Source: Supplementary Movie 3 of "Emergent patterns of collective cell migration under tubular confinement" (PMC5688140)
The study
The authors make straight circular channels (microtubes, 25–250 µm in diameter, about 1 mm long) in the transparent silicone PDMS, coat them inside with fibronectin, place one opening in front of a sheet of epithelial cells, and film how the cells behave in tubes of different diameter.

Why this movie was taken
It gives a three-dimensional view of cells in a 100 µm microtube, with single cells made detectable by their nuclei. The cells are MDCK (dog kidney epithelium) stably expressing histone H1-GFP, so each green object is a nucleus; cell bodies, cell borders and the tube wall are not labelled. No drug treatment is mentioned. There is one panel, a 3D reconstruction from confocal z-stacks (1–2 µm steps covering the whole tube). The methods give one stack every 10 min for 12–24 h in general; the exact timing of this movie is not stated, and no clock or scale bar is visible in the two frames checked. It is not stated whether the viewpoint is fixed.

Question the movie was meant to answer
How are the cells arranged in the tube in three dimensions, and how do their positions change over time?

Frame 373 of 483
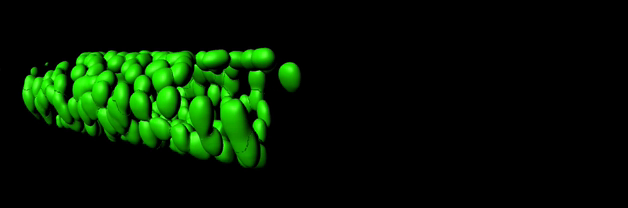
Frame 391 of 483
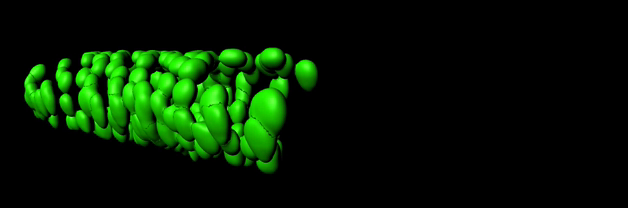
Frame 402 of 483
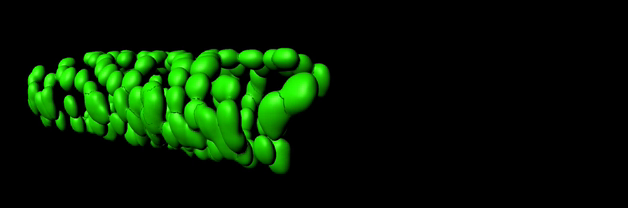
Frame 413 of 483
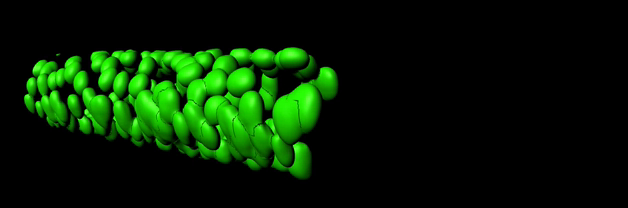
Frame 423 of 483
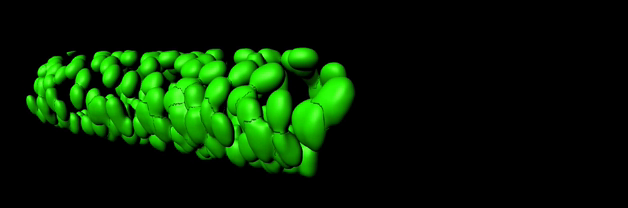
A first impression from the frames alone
The breakaway 'pair' may be one binucleate leader cell rather than two cells. Seen: two nuclei stay in contact in every sampled view, from side by side on the floor (330-343), up the near wall (371-413), through the break from the sheet (439-452), and ahead of it (463-481). Their contact narrows at 434 and 452 but is never clearly lost. Where the pair reaches the same place in the view as the later foremost follower (452 versus 477), its nuclei look similarly tall but somewhat wider, although depth may differ. Known: spread cells at a free epithelial edge usually have well-separated nuclei, and leading cells of the regenerating zebrafish epicardium are often multinucleate and polyploid. Inference: two nuclei in a shared cytoplasm would explain the lasting contact, the large size and the joint turning without a strong junction. The notes assumed two cells throughout. Blur and touching surfaces also make ordinary neighbours look joined, so this is a hypothesis.

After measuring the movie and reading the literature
Breakaway leading nuclei show gaps between them
Two nuclei at the front of a kidney-cell tube travel and break away together, but a second view of what appears to be the same experiment shows clear gaps between them at 6 of 25 time points, so the unbroken contact is a rendering effect; whether they share one cell is untested.

The decisive test, a membrane between the two nuclei, cannot be run: only nuclei are labelled. DNA content cannot be measured either, because the display is clipped. What follows concerns one pair in one specimen.

As a sheet of kidney epithelial cells lines a 100 um tube, two nuclei take the lead, climb the wall, turn together and break away. The first reader saw them touching in every view and proposed one binucleate leader. The travelling pair is real. The unbroken contact is not.

Movie 3 is a smoothed surface rendering seen obliquely, with 136 distinct images. Supplementary Movie 5, an unrolled view with clock and scale bar, shows the same leading pair and follower chain image by image. The match is by eye; a numerical alignment failed.

In Movie 5 the centres lie 12.6-26.2 um apart over the last four hours. In 6 of 25 frames the line between them falls to 0-7% of peak, leaving gaps of 5.5-13.8 um; in 16 of 25 the nuclei are not resolved. Three gap frames can be judged in Movie 3, and all three are drawn joined. So the rendering cannot show lasting contact. At the gaps the centres are 20-26 um apart, against a follower nearest-neighbour median of 15.6 um: ordinary cell spacing, although only one of 25 distances exceeds the followers' 95th percentile.

Several measurements do not favour two separate cells. The pair's separation stays bounded and closes again. Of 12 other front pairs, 8 parted and 4 stayed close for 160 min, so lasting closeness is not unique but is the less common outcome. Nuclear area was 200 um2 against 122 in clipped frames, yet similar late on (medians 126 and 132), so size is unresolved. Unrolling may also distort distances around the tube.

The pair first shows as two lobes at Movie 5 frames 91-93, out of one compact object with a similar total signal. A division, a failed division or two stacked nuclei sliding apart would all fit; no mitotic figure was seen.

Best reading: two cells, perhaps sisters, leaving as a doublet (about 0.75, inferred). A binucleate cell remains possible (about 0.2). No similar leading pair was identified in sampled frames of 4 other movies (1, 2, 4, 6). I found no mention of binucleation in the paper or its supplements; it reports leader detachment for mitomycin-treated narrow tubes. Multicell breakaway in microchannels is known in cancer cells (PMC12410839). The zebrafish leader-cell claim could not be checked.

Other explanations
1) One binucleate leader cell: about 0.2. For: bounded separation, joint turning, joint detachment, larger clipped area. Against: gaps in 6 of 25 frames with centres at ordinary cell spacing. Needs a membrane label; not excluded.
2) Recent sister cells, a version of the best explanation (about 0.3 within it). For: one compact object (M5 86-88 and 90, integrated grey 52-60k; M5 89 merged with neighbours, 86k) becomes two lobes at M5 91-93 (49-56k). Against: no mitotic figure seen at 10-min sampling; the object looked bilobed at M5 84-85, so two stacked nuclei sliding apart fits as well. A failed division giving a binucleate cell would look the same.
3) One lobed or polyploid nucleus: under 0.03; background lies between the two in 6 of 25 frames.
4) Movies 3 and 5 not the same specimen: under 0.05, by image-by-image match. If so, the gap evidence would not apply.
Independent caveat, identity swap between early and late pair: about 0.1, M5 106-110 is ambiguous on the dim side wall. Late gaps do not depend on it.

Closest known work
PMC12410839 (passages opened) is nearest for the breakaway: invading cancer cells in microchannels leave mostly singly, with multicell ruptures in wider channels. Same: small groups leave a confined front. Differs: cancer cells, chemical gradient, microchannels, nothing on nuclear number.
PMC5688140 (source, passages and figures read): reports leader detachment under another condition, nothing on paired nuclei.
PMC9091983 (passages opened): p53/p21 in leader cells; no passage found on binucleation.
PMC7860123 (abstract only): wound-induced polyploid syncytium in fly epithelium.
The zebrafish epicardium polyploid-leader paper was not found in three searches, so not checked. Left as new: only one unreplicated pair detaching from an untreated 100 um MDCK tube, unremarked in the passages read.

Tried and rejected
Front-edge correlation to align Movies 3 and 5: uninformative; image matching by eye used instead. Integrated H1-GFP as DNA content: not usable, since Movie 5 is clipped in its bright half and brightness varies with depth. Nuclear area: conflicting between clipped and late frames, so not used for either side. Division at M5 90-91: not shown. The 33 um separation at M5 109: not used, one nucleus lies on the dim side wall. Touching frames M5 112-120 as a control for the gap test: weak, because clipping can itself fuse two nuclei.

